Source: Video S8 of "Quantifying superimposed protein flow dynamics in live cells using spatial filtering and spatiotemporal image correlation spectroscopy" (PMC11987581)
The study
The authors filter fluorescence time series spatially before spatiotemporal image correlation spectroscopy (STICS), which calculates local flow speed and direction, and test this on simulations and live cells.

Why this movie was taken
It shows STICS calculated from heterogeneity maps, in which each pixel is normalised to its local mean intensity (kernel 8 pixels, about 1.7 µm). The cells are immortalised human umbilical vein endothelial cells (HT-HUVEC) stably expressing mRuby3-MYL9, a reporter of nonmuscle myosin II (grey), imaged by widefield microscopy every 15 s and registered. After a title card there is a single panel: myosin images overlaid with STICS vectors. Arrows give direction and speed (reference arrow 0.1 µm/min); their colours probably also code speed, but this is not stated. Analysis region 16 pixels (about 3.43 µm), window 5 frames (1 min 15 s). Printed labels give window number (K), frames (F) and time (T), ending at 21 min 00 s. Scale bar 5 µm.

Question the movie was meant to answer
In which direction and how fast does the myosin signal move locally, and how does this vary across the cell and over time?

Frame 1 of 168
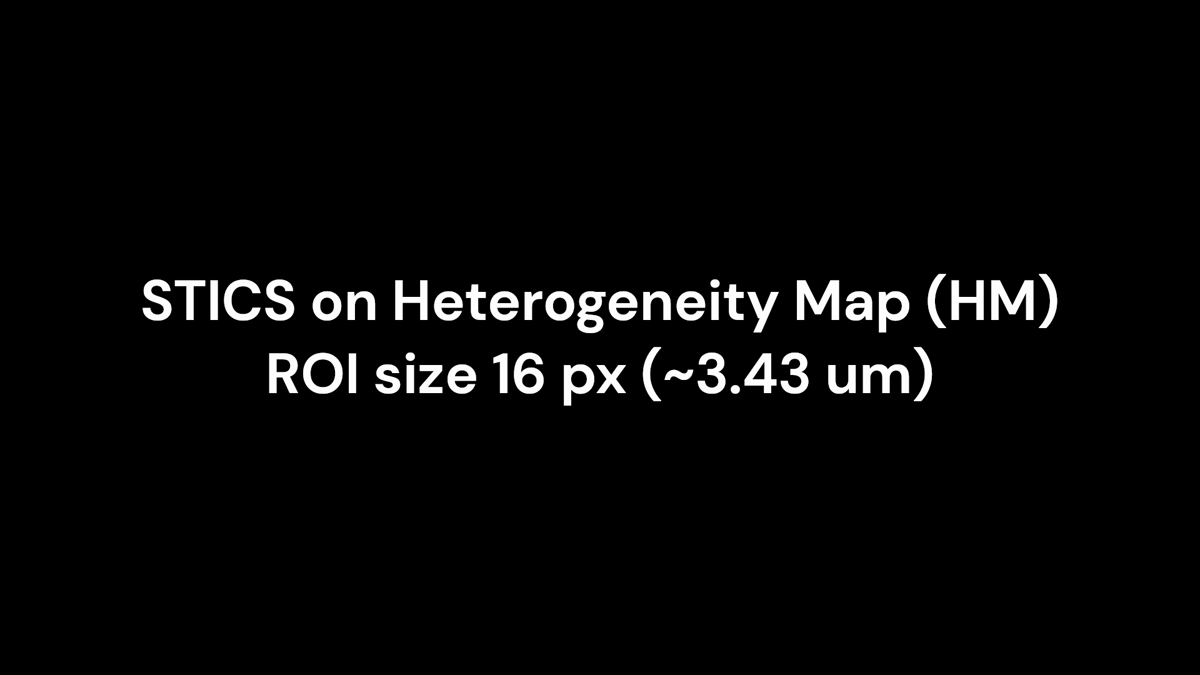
The system is the contractile cortex and stress-fibre network of an endothelial cell, the cell type that lines blood vessels and must hold tension against its neighbours and substrate. Its motor is nonmuscle myosin II: paired heavy chains carrying essential and regulatory light chains, here reported by mRuby3-MYL9, a tagged regulatory light chain. In other work, phosphorylation of this light chain by kinases such as ROCK and MLCK favours assembly of myosin into bipolar filaments about 0.3 µm long, which pull antiparallel actin filaments together. In adherent cells these filaments typically form near the edge, drift inward with retrograde actin flow, and join arcs and stress fibres anchored at focal adhesions.

The experiment asks how fast and in which direction this myosin pattern moves locally. Normalising each pixel to its surroundings should stop large, bright, slow structures from masking the motion of small clusters. Each vector then averages a patch about 3.4 µm wide over 75 s, so it reports collective drift of the pattern, including any assembly or loss that shifts it, and not the stepping of single motors.

The cell's state cannot yet be judged, since this frame is only a title card naming the analysis; no myosin or flow is shown.

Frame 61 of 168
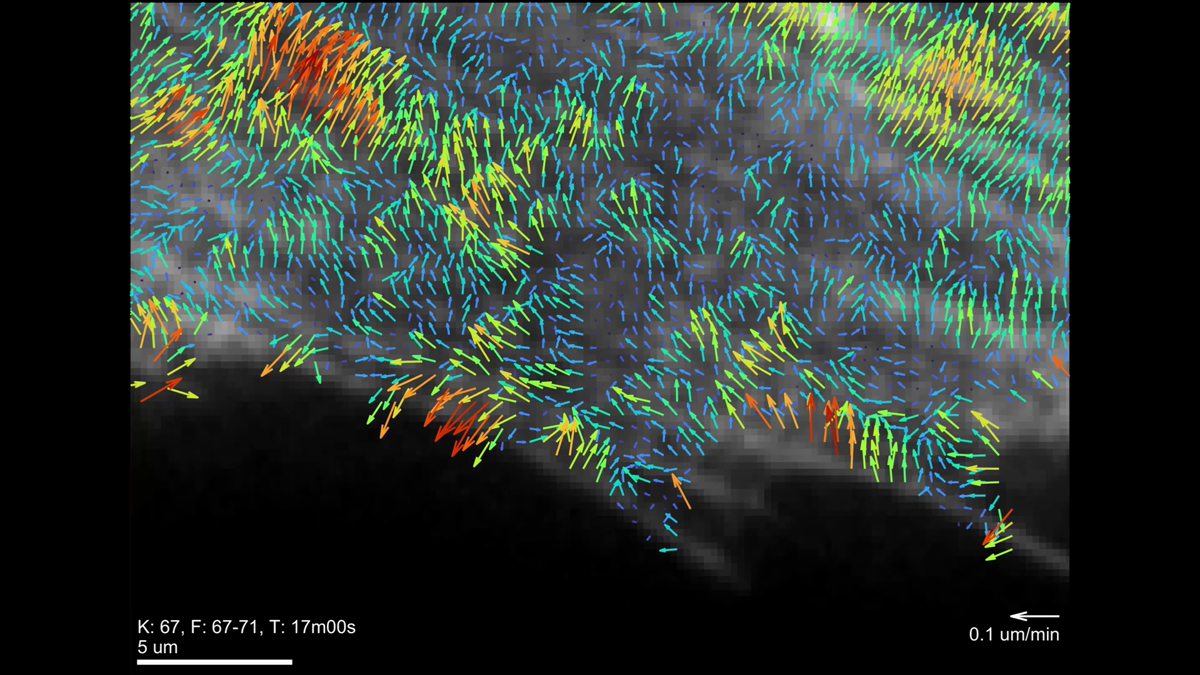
The myosin II network is mostly drifting inward, away from the cell's free edge, at 17 min 00 s on the movie's clock. Most interior vectors indicate only a few hundredths of a µm/min, while faster patches, including two deep in the cell, approach 0.1 µm/min. In U2OS cells, lamellar actin flows at about 0.3 µm/min (PMC3726642), so this network may be held back by crosslinking and adhesions. Such small shifts over a static background could also make correlation understate the speed.

The faster domains lie beside nearly still ones, suggesting that local tension and anchorage differ over a few µm. In one deep domain, vectors cross the oblique myosin bundles, consistent with whole fibres shifting sideways.

Myosin also lines the concave edge, as expected of tensed actomyosin arcs between adhesions; in other cells such inward-bent arcs carry myosin II filaments (PMC8391736). A fainter myosin strand runs along the inner side of the projection, next to this arc. One stretch of margin moves outward while others move inward, perhaps local protrusion against retraction, although windows including empty background make edge vectors less reliable. With no earlier flow map to compare, change over time cannot be judged yet.

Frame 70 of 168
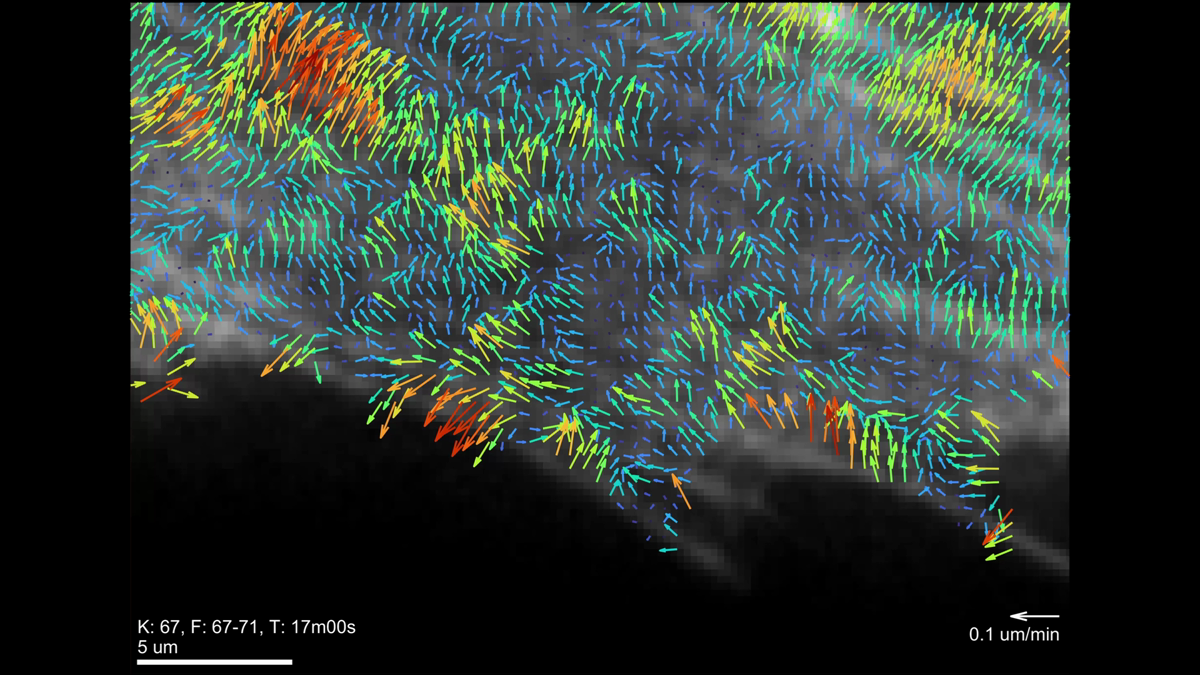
No biological change can be read from this interval: the clock still shows 17 min 00 s and the same 75 s window, and the myosin pattern and its vectors are unchanged. The cell has therefore not been shown to hold a steady flow, because the movie is only repeating one measurement.

That measurement does show how small the movements are. Even a patch moving at 0.1 µm/min shifts only about 0.1 µm between the first and last images of the window, roughly half a pixel and a third of the length of a typical myosin II bipolar filament. The network is thus probably creeping as a connected material, with slight contraction or sliding of bundles, rather than carrying clusters across the cell. Whether the fast domains are lasting contractile sites or brief pulses needs a later window.

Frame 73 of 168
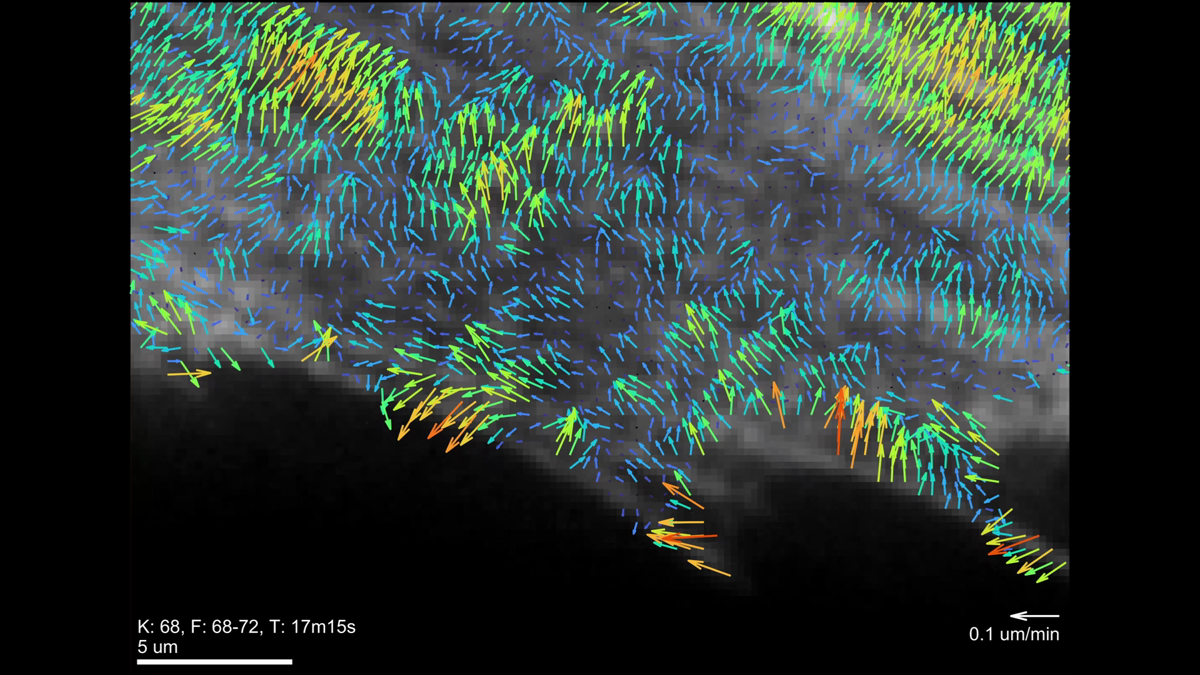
The myosin network keeps its inward drift at 17 min 15 s, but its speed is redistributed between regions. One deep domain slows while keeping its heading, and the other, where vectors cross the oblique bundles, widens with more of its patch moving together. Behind the edge, the cortex goes nearly still in places, while the outward-moving stretch persists at lower speed.

Stable directions with changing speeds suit a connected network whose pull or adhesive grip varies locally, for example as myosin filaments assemble and disassemble or focal adhesions load and slip. That is a guess, as neither phosphorylation nor adhesions are labelled.

This window shares four of its five images with the last, so some persistence is built in, and with subpixel shifts one new image could alter the speeds. The slowing is thus not yet a contractile pulse ending. The new sideways vectors at the pointed projection are similarly uncertain, since little myosin signal lies there.

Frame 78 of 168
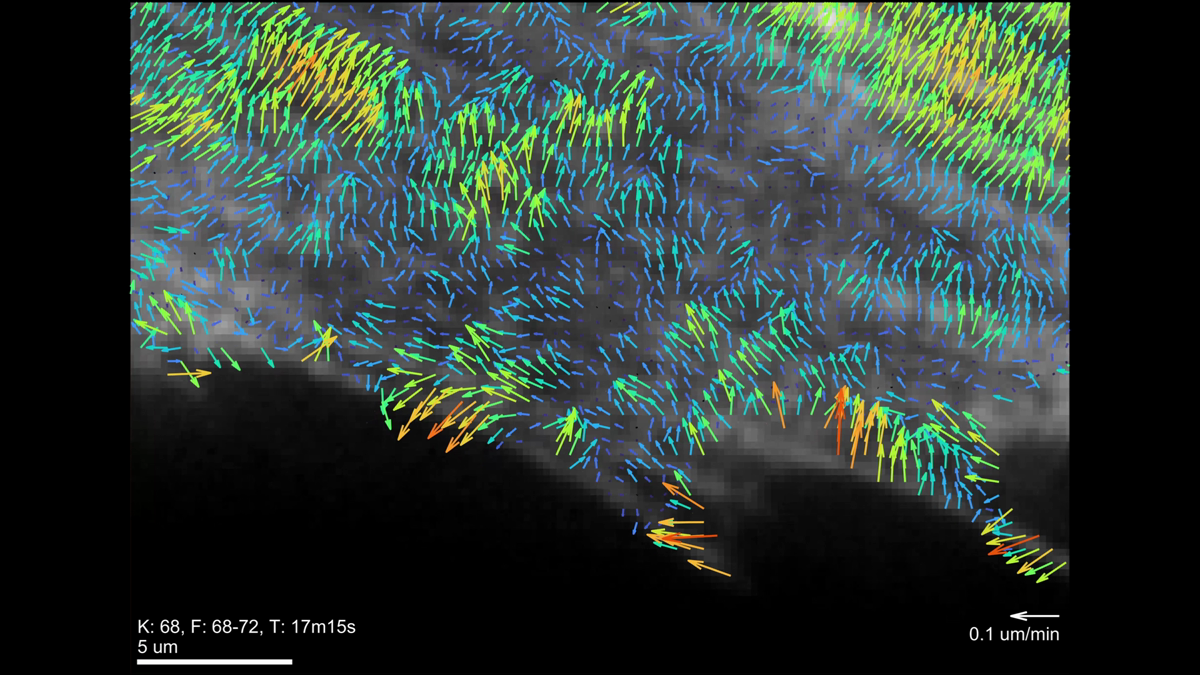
The myosin network shows no new behaviour here: the clock stays at 17 min 15 s, and the vectors and myosin pattern are unchanged, so this is the same 75 s measurement held on screen. It does not show that the flow is steady.

The held map does show how motion varies along the margin. At part of the concave edge, myosin moves inward at about 0.1 µm/min or slightly more, yet about 3 µm deeper the cortex is nearly still. If both speeds are real, the cortex between them is shortening by a few percent per minute, as expected where myosin II filaments draw actin together against a better anchored interior. Myosin loss on the outer side of the arc, or gain on its inner side, could shift the pattern in the same way. The gradient spans only about one analysis region and its fast end borders empty background, so this local contraction remains a guess.

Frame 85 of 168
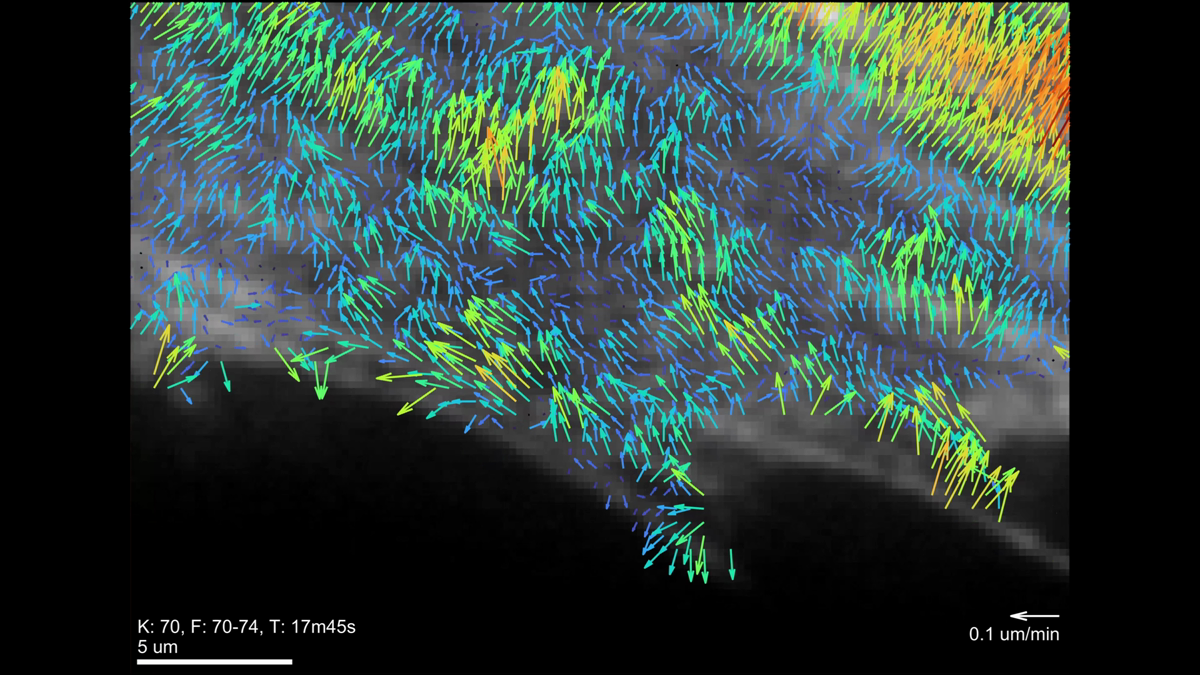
The myosin network moves inward more coherently by 17 min 45 s, as several nearly still patches between the edge and the deep bundles join the drift. The deep domain crossing the oblique bundles speeds up to about 0.1 µm/min, with peaks near 0.14 in the 17 min 30 s window, holding its heading through both new windows. Stress fibres there are probably being pulled sideways as a group, by stronger contraction deeper in the cell or by weaker anchorage. The other deep domain does not share the acceleration. The myosin pattern shifts inward by about 0.1 µm across the whole field, so residual registration error may add to the general drift but not to these differences between domains.

The margin begins to change shape. The concave arc has receded by roughly 0.1 µm, and the inner flank of the projection beside it by about 0.3 µm, as expected if tensed myosin-rich edges are pulling in. Faint, myosin-poor signal is also appearing just outside the far margin, perhaps an early protrusion. The separate outward-moving stretch has mostly turned inward or along the edge. Vectors at the projection swing from sideways to inward to partly outward within 30 s, despite overlapping windows, so they are probably mostly noise.

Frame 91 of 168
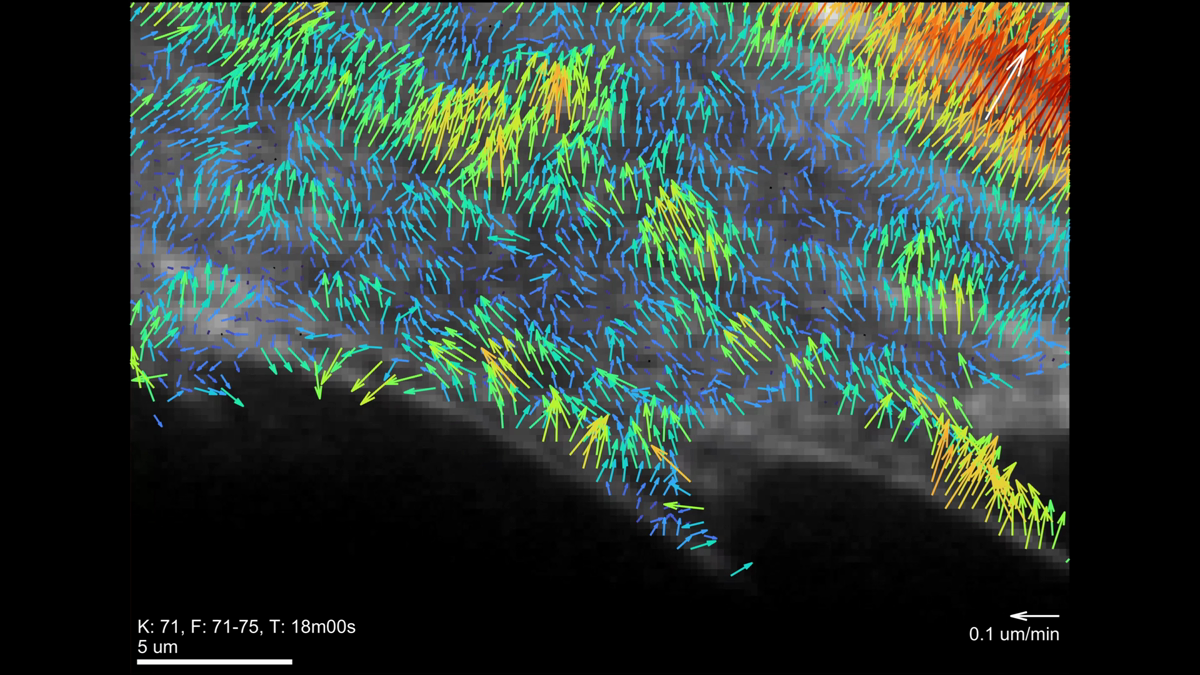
The myosin network speeds up by 18 min 00 s in the deep domain that crosses the oblique bundles. More of that patch exceeds 0.1 µm/min, with one vector near 0.16, and its heading holds. This window shares only one image with the 17 min 00 s window, so the persistent direction is not just built in by overlap. The pattern across the whole field shifts inward by a further 0.09 µm or so in this interval, so part of the speed-up may be residual registration error. Speed still rises with depth by several hundredths of a µm/min, which fits a pull from contraction beyond the field or anchorage released there. The other deep domain also widens.

At the far margin, a thin, myosin-poor protrusion now spreads about 1 µm beyond the earlier edge. It is probably a lamellipodium, since in other cells myosin II marks the lamellum behind it (PMC2535565), but actin is not labelled.

On the other side of the projection the bay is widening: the projection's inner flank has withdrawn about 0.7 µm since the first window, and the arc slightly. Fast inward motion extends farther along one end of that arc while the cortex behind stays slow, supporting my guess of local shortening. Vectors at the projection swing again, consistent with noise.

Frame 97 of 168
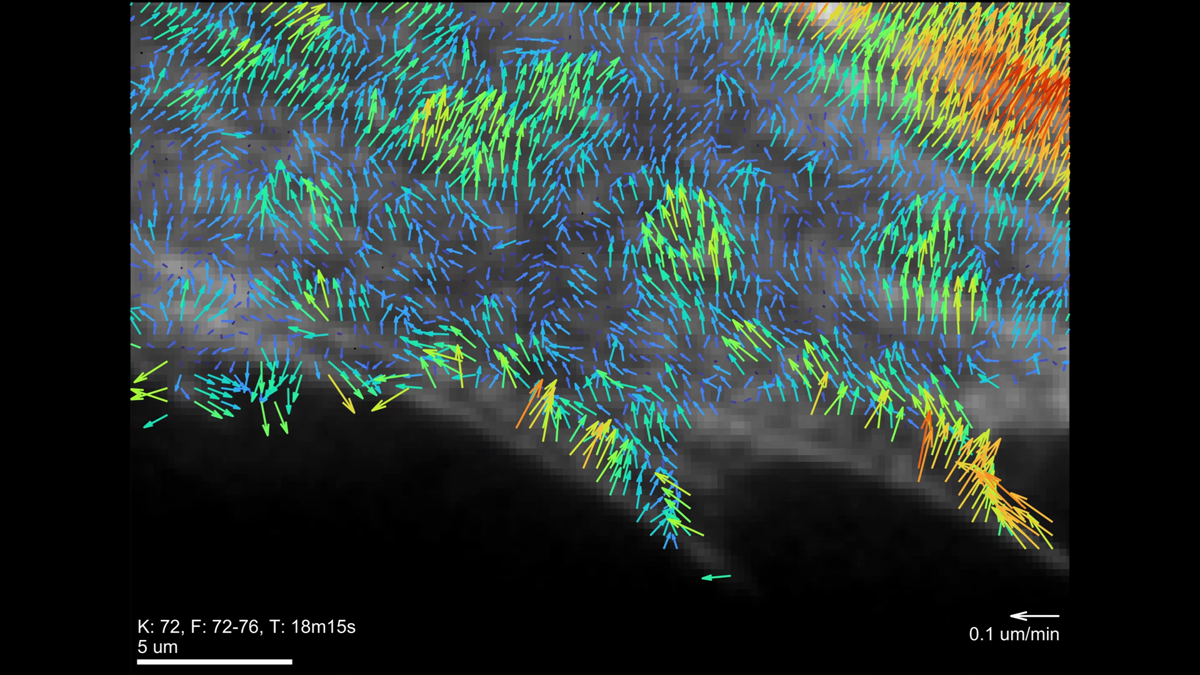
The myosin network slows across much of its depth at 18 min 15 s, yet keeps its inward heading. In the domain crossing the oblique bundles, speed falls from its recent peak but still exceeds 0.1 µm/min in places; the other deep domain slows more and its fast patch shrinks. This is the first window sharing no image with the 17 min 00 s window, so the matching direction is independent evidence of sustained drift. A persistent pull with fluctuating contraction or anchorage would fit. Residual registration error could contribute to the shared slowing, but two patches midway to the edge largely keep their speed.

At the end of the concave arc, fast inward motion persists while the cortex behind is slower, and the bay beside the projection has widened to about 1 µm, so contraction along this edge is the simplest reading. Outward vectors multiply along the far margin, where the faint protrusion is spreading. Their headings are scattered because little myosin lies there, but the outline itself supports real protrusion. The cell is therefore extending one part of its margin while drawing in another.

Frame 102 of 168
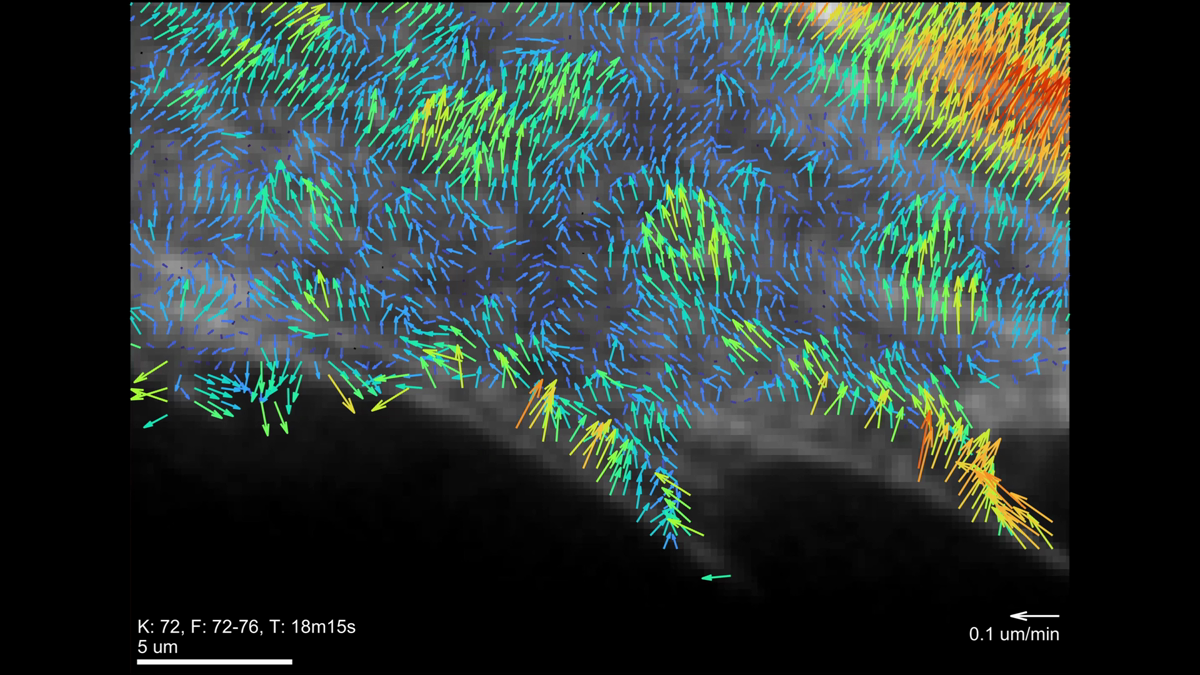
The myosin network shows no new behaviour: the clock stays at 18 min 15 s, with the same myosin pattern and vectors, so this one held measurement says nothing about whether the drift continues.

The held map does help judge how large the moving units are. The deep domain crossing the oblique bundles is coherent over roughly 8 µm and runs out of the field, well beyond the 3.4 µm analysis region, so many myosin structures there must share a heading, as expected if crosslinked bundles move together. The rounded fast patch midway to the edge is only about 3 µm across. A single moving myosin cluster or bundle segment, shared by overlapping analysis regions, could produce an island of that size. This weakens my earlier inference that tension and anchorage differ over a few µm, because the small patches may reflect the size of the analysis region rather than separate contractile units.

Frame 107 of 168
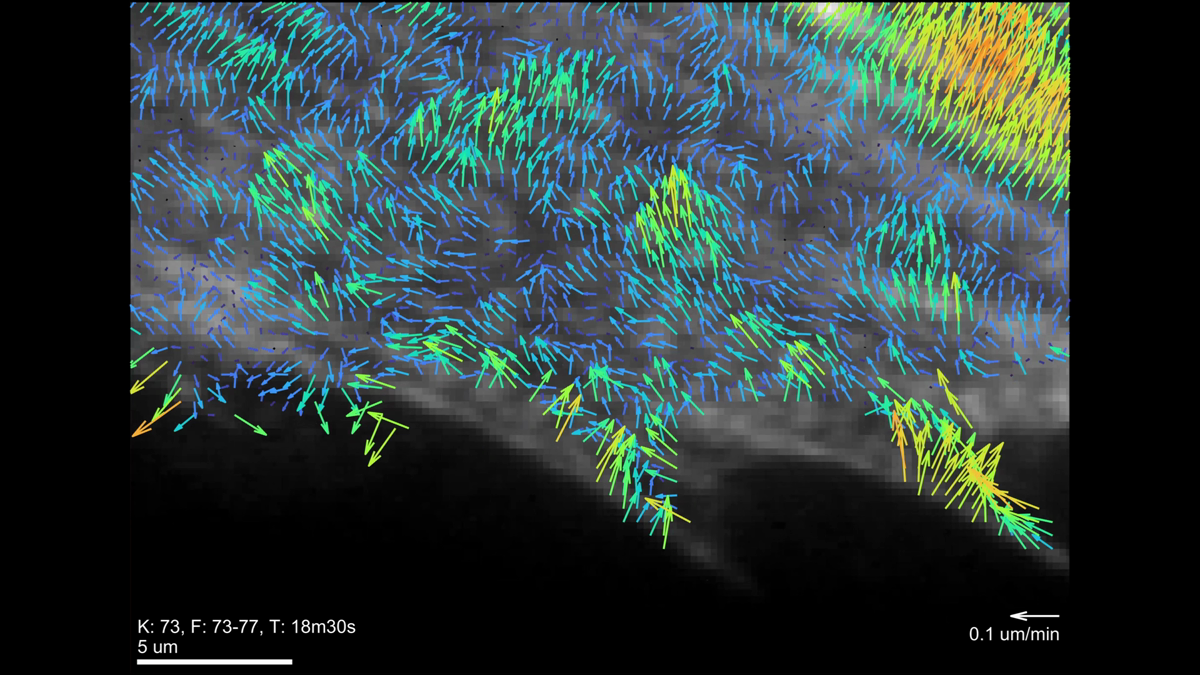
The myosin network slows further in its deep domains by 18 min 30 s, while slow drift over much of the field turns from straight inward toward sideways, along the edge and away from the fast deep domain. That domain now peaks nearer 0.12 µm/min with a similar inward heading, so the pull or release behind it is weakening rather than reversing.

The turn is clearest in the cortex near the margin farthest from that domain, where a patch also gains some speed. Because the myosin pattern gains the same sideways shift across the whole field, the arc at the cell's edge included, residual registration error is a likely source of much of the turn.

The patch midway to the edge and the inward-moving end of the concave arc persist despite this change. The arc has now receded about 0.2 µm since the first window, and the inner flank of the projection about 1.2 µm. At the far margin the faint protrusion keeps growing, about 1.2-1.3 µm beyond the first outline, so outward vectors there probably include real extension even though their headings scatter.

